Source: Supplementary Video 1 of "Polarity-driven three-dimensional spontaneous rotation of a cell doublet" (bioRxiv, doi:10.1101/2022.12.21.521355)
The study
The authors embed single MDCK II cells (dog kidney epithelial line) in a thin layer of Matrigel close to the coverslip, let them divide into doublets and small clusters, and use live imaging, mechanical perturbation and theory to study how neighbouring cells interact mechanically in three dimensions.

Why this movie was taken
It is part of the basic description of the assay, a wide field with many separate cells and clusters, with no drug or other perturbation stated. Green is E-cadherin-mNG, marking cell-cell junctions; red is podocalyxin-mScarlet, used to see the lumen. Single panel, live fluorescence microscopy (spinning disk in the methods); whether each frame is one plane or a projection is not stated. The printed clock (hh:mm) runs from 00:00, the start of the movie, to 14:00 over 43 frames, so about 20 min per frame if evenly spaced. The scale bar is printed as 10 µm (the legend says 20 µm).

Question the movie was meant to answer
How do cells and small clusters in Matrigel behave over many hours, in their movement, their cell-cell interfaces and their lumens, and how does this compare between clusters in the field?

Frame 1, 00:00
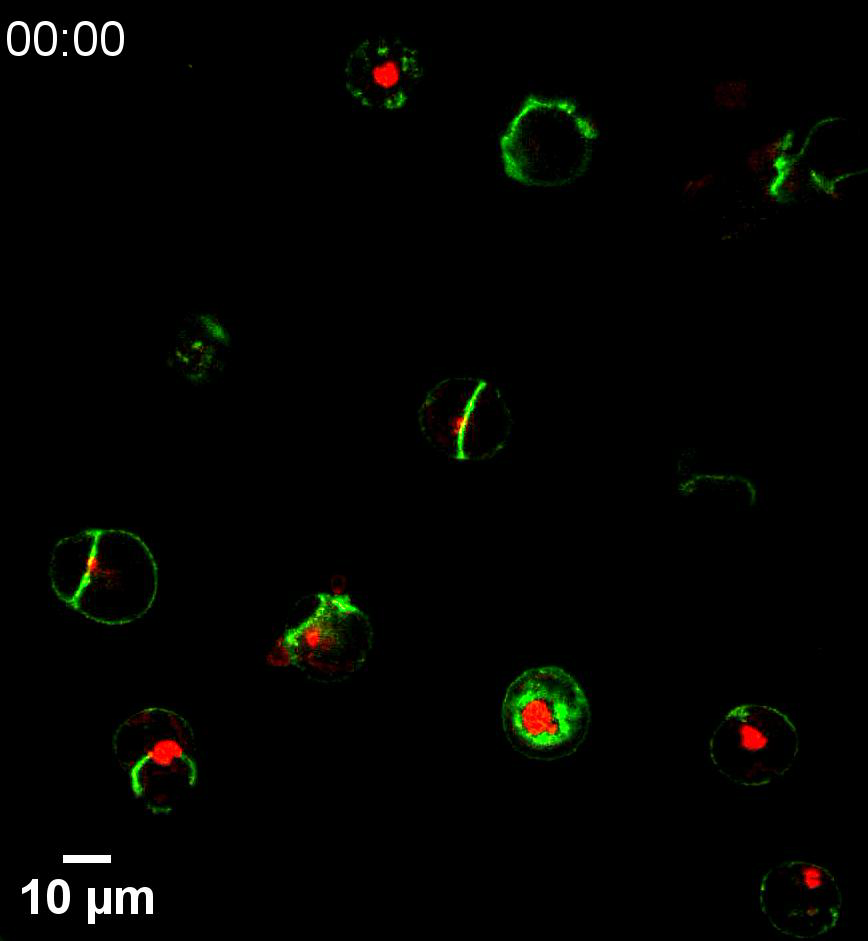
Each sphere is one or a few MDCK cells held in Matrigel, which replaces the flat substrate with matrix on all sides. After division, E-cadherin on the two daughters binds across their shared face and couples, through catenins, to cortical actomyosin, so the shape of that face reflects the forces the partners exert on each other. In MDCK cells generally, podocalyxin is carried from the outer surface to the middle of the contact, where the apical lumen opens. MDCK clusters in matrix are also known to rotate, so the movie can test whether these do and whether interface shape follows.

Most clusters are already at an early polarised stage. Two doublets cut edge-on concentrate E-cadherin in one interface, with far less on the free surface, and podocalyxin sits partway along it, marking a nascent lumen. One of these pairs is clearly unequal in size in this section. In another doublet the interface bows around the smaller partner and carries a larger podocalyxin patch, suggesting unbalanced tension or pressure, or active force. Several spheres show podocalyxin without a clear interface: they may be doublets whose contact lies near the image plane, or single cells with internal apical stores. Podocalyxin-bearing blebs flank one cluster, possibly shed or dying material. Motion cannot be judged yet.

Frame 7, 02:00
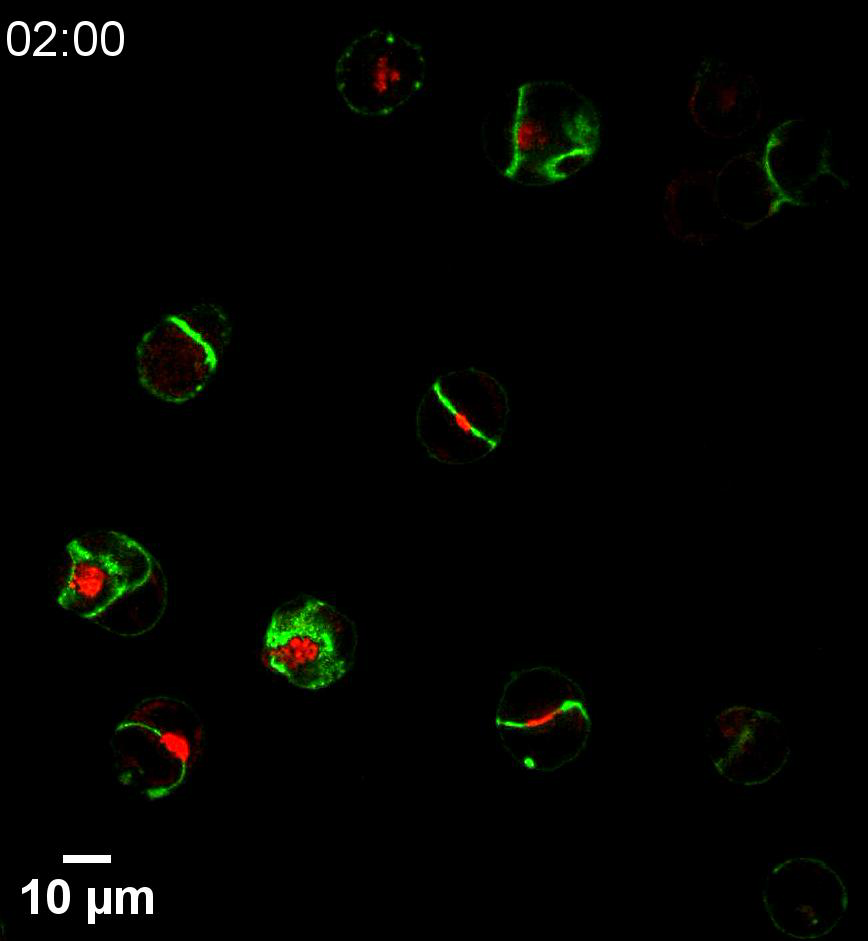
The doublets are rotating within the gel, each with its own axis and sense. The central pair turned roughly 60° counterclockwise, its E-cadherin interface carrying the podocalyxin patch around while the pair stayed put. The bowed doublet turned clockwise and kept its bow. Opposite senses rule out stage drift and argue for forces made inside each pair, probably each cell's polarised actomyosin pulling tangentially on Matrigel while E-cadherin holds the partners together.

The lower-middle sphere and an upper one alternate between face-on and edge-on contacts, so they probably rotate out of plane; this supports reading the former as a doublet with a tilted contact. Its interface is now S-shaped with podocalyxin stretched along the middle, as if the partners push into each other in opposite directions.

The lower-right sphere has probably divided. It lost its central podocalyxin, was an empty round outline at 00:40–01:00, and from 01:20 a blurred E-cadherin contact crosses it without a podocalyxin patch; a focus change in the first hour could contribute.

The unequal "doublet" now shows junctions meeting at a vertex, so it probably has three or more cells. The uppermost sphere never shows an interface, suggesting a single cell.

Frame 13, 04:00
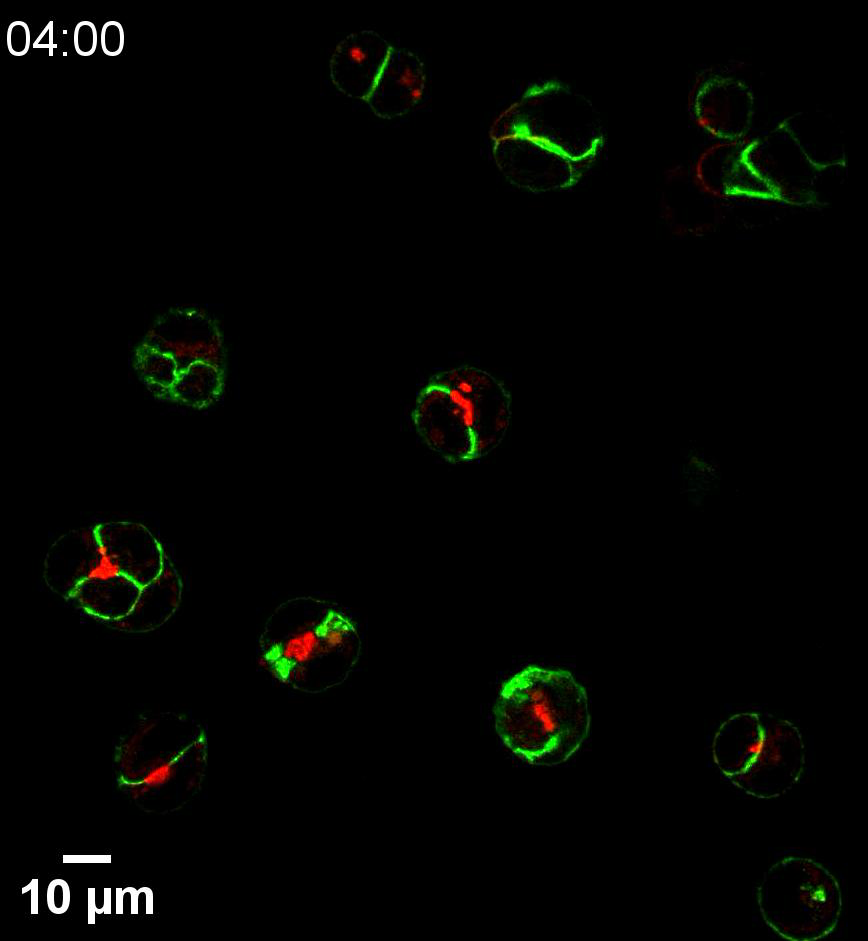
The uppermost sphere was indeed a single cell, and it has now divided. Its internal podocalyxin separated into two groups, the cell elongated and pinched, and within about 20 minutes an E-cadherin contact spanned the daughters. Podocalyxin still lies away from that contact, so adhesion assembles here before any apical patch forms. The lower-right pair is a step further: its contact has been present since 01:20, and a podocalyxin patch gathered on it only at about 03:20, with the pair hardly turning. The cluster left of centre probably gained a cell too: one member rounded, then two small outlined profiles took its place, though reorientation could contribute.

Rotation continues without reversal in the clearest pairs. The central doublet turned roughly a half-turn counterclockwise, faster than before, while its interface went from straight to cup-shaped. Its podocalyxin patch left and re-entered the section, so the axis is probably tilted. The lower-left doublet kept turning clockwise but lost its bow, becoming gently S-shaped; curvature is therefore not a fixed size effect, and probably reflects changing forces or the section cut. Its podocalyxin patch showed small dark gaps at 03:00–03:20, possibly first openings of a lumen, and looks solid again now. The lower-middle doublet again presents its contact face-on, a broad E-cadherin ring around podocalyxin, supporting out-of-plane turning.

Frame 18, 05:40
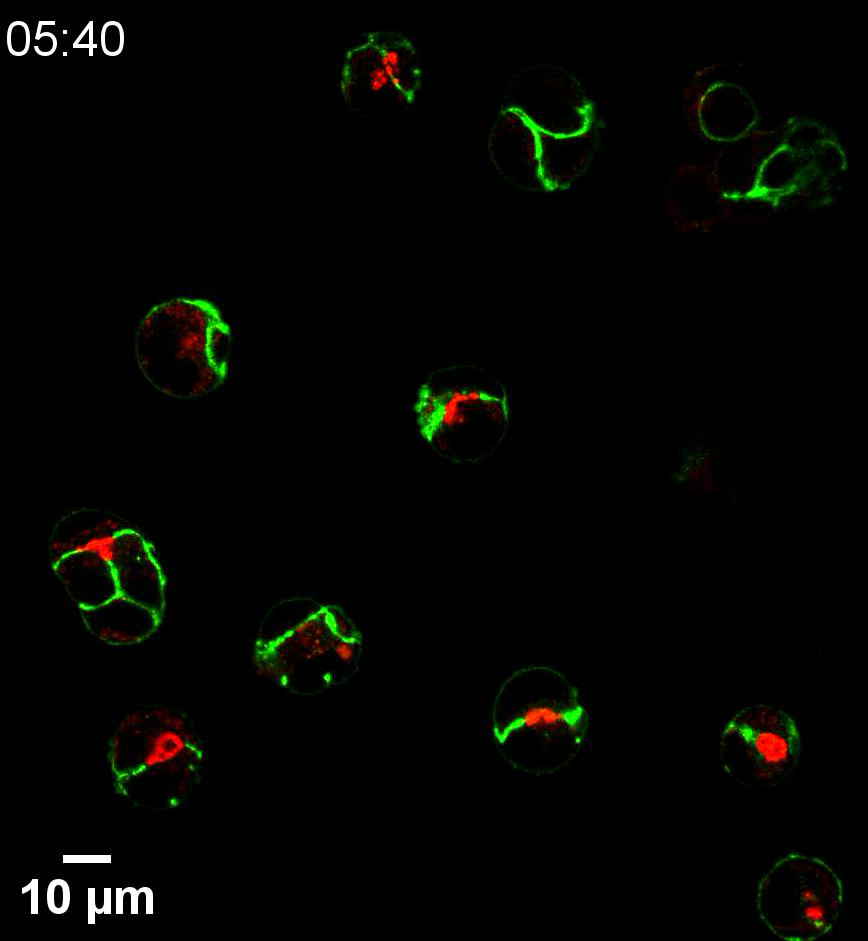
The lower-left doublet has opened a lumen. Its podocalyxin, solid at 04:00, was a ring around a dark centre by 04:40, as expected when apical membrane parts and fluid accumulates. At 05:00 the section cuts it as a lobed patch, and the ring is back at 05:20 and 05:40. The pair kept turning clockwise by about a half-turn throughout, so opening a lumen did not stop rotation.

The newly divided top pair is one step behind. Podocalyxin in both daughters moved to the E-cadherin contact within about 40–60 minutes, then gathered there in clumps, probably vesicles being delivered to a new apical site. The lower-right doublet's patch also enlarged, though tilt may contribute.

The left cluster turned only about 40° clockwise; it has at least four cells, three of which meet at the podocalyxin-rich vertex while the fourth joins at a second vertex. The upper cluster's curved Y of contacts confirms at least three cells. The central doublet's interface turned clockwise between 04:40 and 05:20, just after its contact had passed through a face-on view, so its earlier steady counterclockwise rotation has reversed or its axis has tilted.

In the upper-right cluster, a closed E-cadherin ring has lain inside a larger faint outline since about 04:00, with podocalyxin on the ring at 05:00–05:20. A strongly cupped contact seen down its axis would look like this.

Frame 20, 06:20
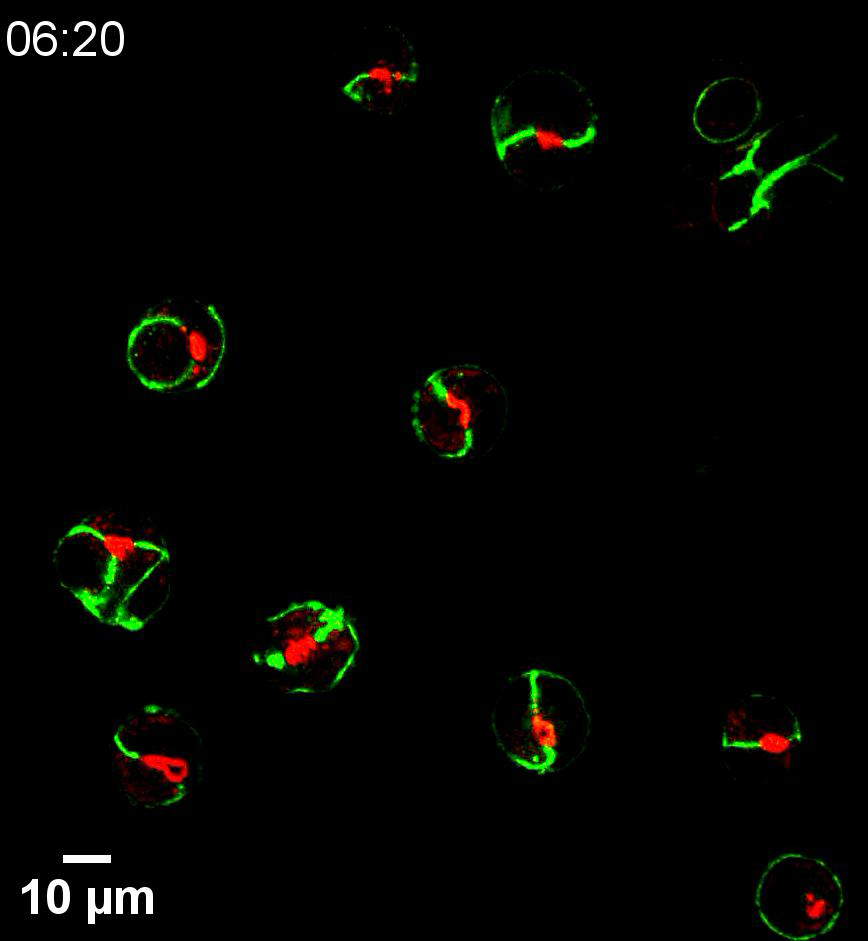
Rotation continues while apical membrane consolidates at the contacts. The lower-middle doublet, beside the lower-right pair, turned about 90° clockwise in 40 minutes. Its podocalyxin went from a solid band to a small ring with a dark centre, probably a second lumen starting to open, though a new section through an existing cavity could look similar. In the top pair, podocalyxin clumps condensed into one compact patch between E-cadherin arms, consistent with continued apical delivery. This youngest pair has also begun to rotate: its contact, which moved little in the first 80 minutes after division, swung roughly 75° counterclockwise in this interval.

The central doublet turned clockwise through both steps, ending with an S-shaped interface, so its change of apparent direction persists; a tilting axis remains possible. The lower-left pair also kept turning clockwise.

Out-of-plane turning exposes hidden organisation. The upper cluster swapped its podocalyxin-free Y for a contact carrying a patch, so its cells had already polarised. The lower-right patch shrank as its contact came edge-on, so its earlier enlargement was probably tilt. In the cluster above the left one, a bright podocalyxin patch now sits on a contact for the first time, about two hours after one of its cells divided. The left cluster barely turned, keeping podocalyxin at its vertex.

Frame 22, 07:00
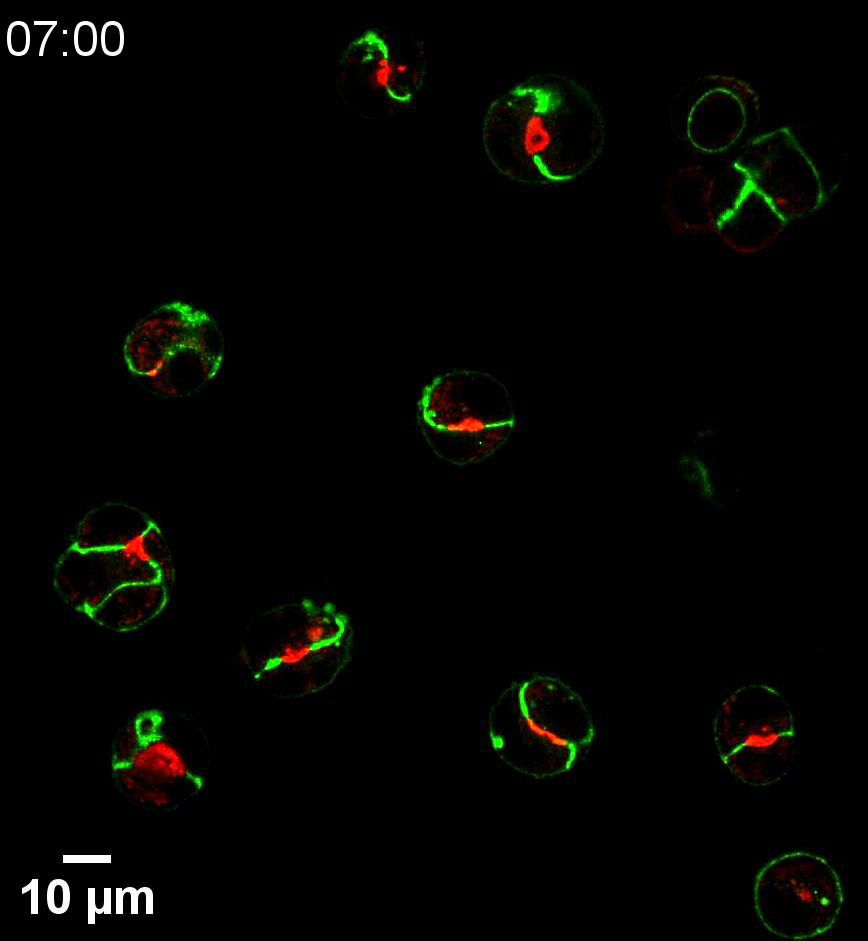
Rotation persists in most clusters. The top pair, divided only about three hours ago, speeded up: it turned roughly 90–100° counterclockwise, its E-cadherin arms sweeping into an S around the compact podocalyxin patch. A mature lumen is therefore not needed for turning. The upper cluster turned a similar amount in the same sense, and its podocalyxin became a ring around a dark centre, probably an opening lumen. The left cluster has left its near-standstill, its podocalyxin vertex moving about 50° clockwise around the cluster.

The central and lower-middle doublets kept turning clockwise, by more than 90°. The central interface straightened from its S, so rotation does not fix one interface shape. The lower-middle podocalyxin is now a thin solid band, so the second lumen I suggested earlier was probably only a section effect.

The lower-left lumen now appears as a broad podocalyxin disc, probably tilt rather than collapse. A small closed E-cadherin loop beside it is probably a fold or finger of one cell cut across. By contrast, the upper-right cluster shows faint podocalyxin on free surfaces, suggesting inverted or incomplete polarity.

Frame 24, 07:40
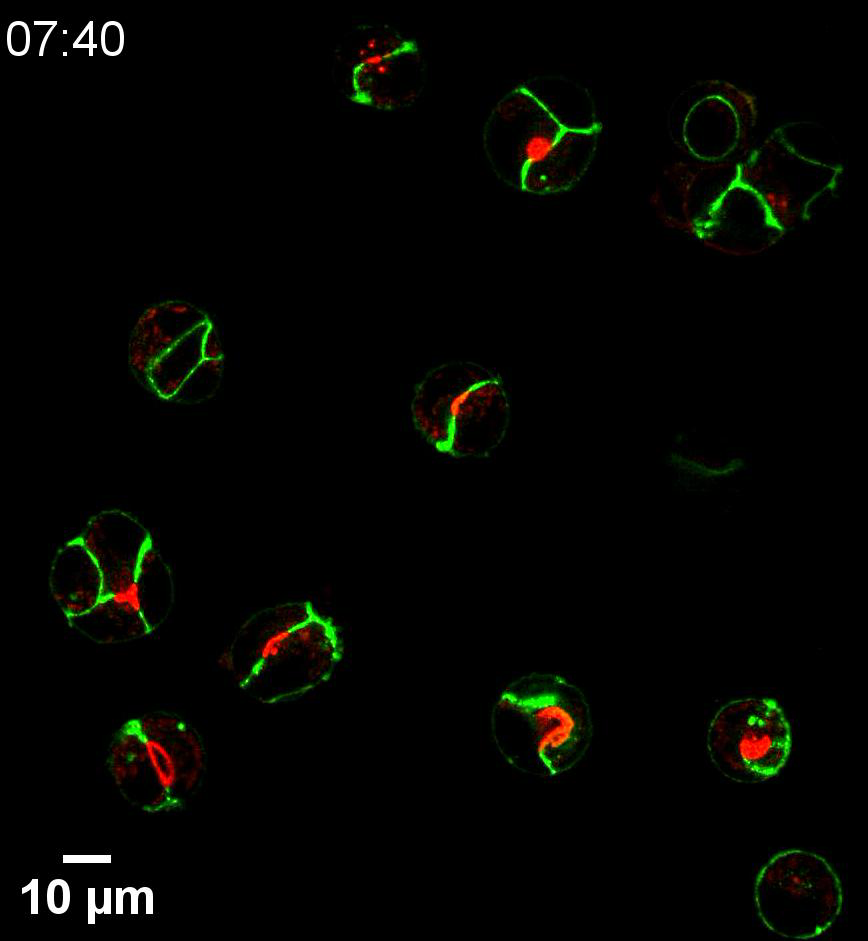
Rotation now includes the larger clusters as coherent units. The left cluster, which was only starting to turn by 07:00, swung a further 90° clockwise with podocalyxin fixed at its vertex, so its cells probably turned together rather than swapping neighbours. The central doublet kept turning clockwise and the top pair counterclockwise, each by about 90° or more, so both senses persist side by side.

The lower-left lumen reappears as an elongated podocalyxin ring with a dark centre, supporting tilt over collapse. In the upper cluster the ring persisted, then became a solid spot near a three-way junction, probably a grazing section through the same apical site.

The lower-middle doublet nearly stopped turning in the section while its interface bent further, its podocalyxin band curling from a shallow S into a hook. This probably reflects opposing active forces from the partners, though tilt contributes.

By contrast, the upper-right cluster, with faint podocalyxin still outside, deforms its contacts but barely rotates. Whether its disturbed polarity is the cause remains a guess.

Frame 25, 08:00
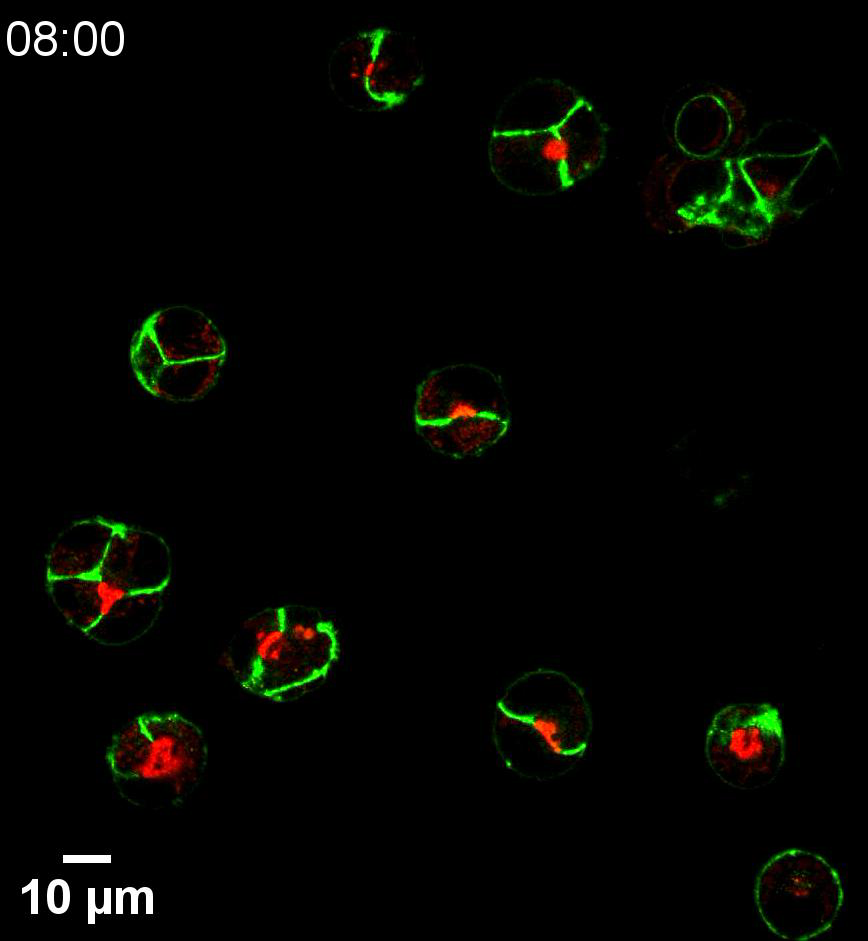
Coherent rotation continues, and the multicellular clusters again turn without rearranging their contacts. The left cluster turned about 45° clockwise, carrying both three-way junctions and the podocalyxin site between its cells. The upper cluster turned roughly 40° counterclockwise, with podocalyxin still on the same arm of its Y. E-cadherin adhesion probably holds neighbours together firmly enough for their traction on Matrigel to turn the whole group. The central doublet (clockwise) and top pair (counterclockwise) each keep their sense, by about 50–60°.

The lower-middle interface unfolded from a hook to an S in 20 minutes, with podocalyxin compacting at its centre. The hook was thus a transient shape or section, not progressive bending. Its overall line also swung about 25° counterclockwise, opposite to its sense before 07:00, although unfolding alone could tilt the line somewhat.

The lower-left podocalyxin again broadened into a disc with dark gaps, consistent with its lumen tilting. The lower-right patch is now lobed around a dark centre, possibly an opening lumen, though its broad E-cadherin sheet shows that this contact is tilted too.

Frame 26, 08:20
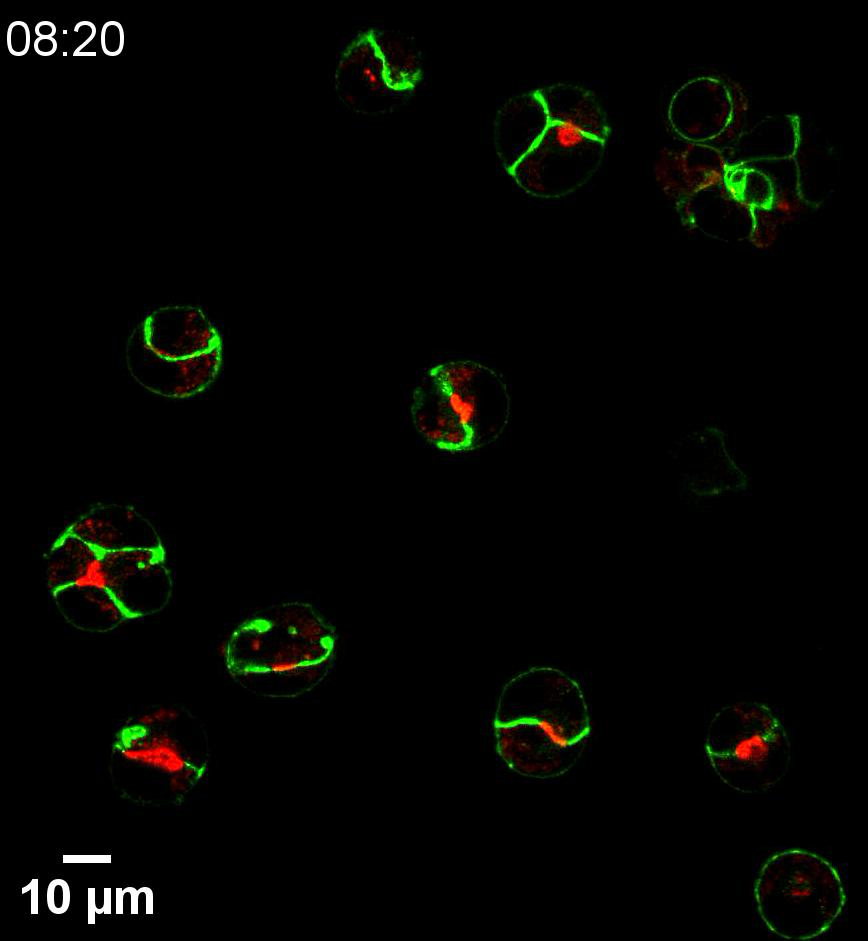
The clusters keep rotating as coherent units. The upper cluster turned about 60° counterclockwise with its three-way junction intact and podocalyxin still on the same arm, while the left cluster turned about 45° clockwise around its podocalyxin-rich vertex. The central doublet swung roughly 70° clockwise and its nearly straight interface became an S, so shape again changes during rotation.

The cluster between the left cluster and the lower-left doublet reoriented most. Its podocalyxin-bearing contact now forms a long cup with a thin apical band at its base, probably through partly out-of-plane turning. The lower-left lumen reappears edge-on as an elongated podocalyxin spindle, again fitting tilt. The lower-right contact is also edge-on, with a compact patch and no clear cavity, weakening my suggestion of a lumen there.

The lower-middle doublet kept its S and turned about 20° further counterclockwise, so its sense has changed for two steps; reversal or a tipped axis could explain this. The upper-right cluster instead reshaped its contacts into tight loops without coherent rotation, its faint outer podocalyxin persisting.

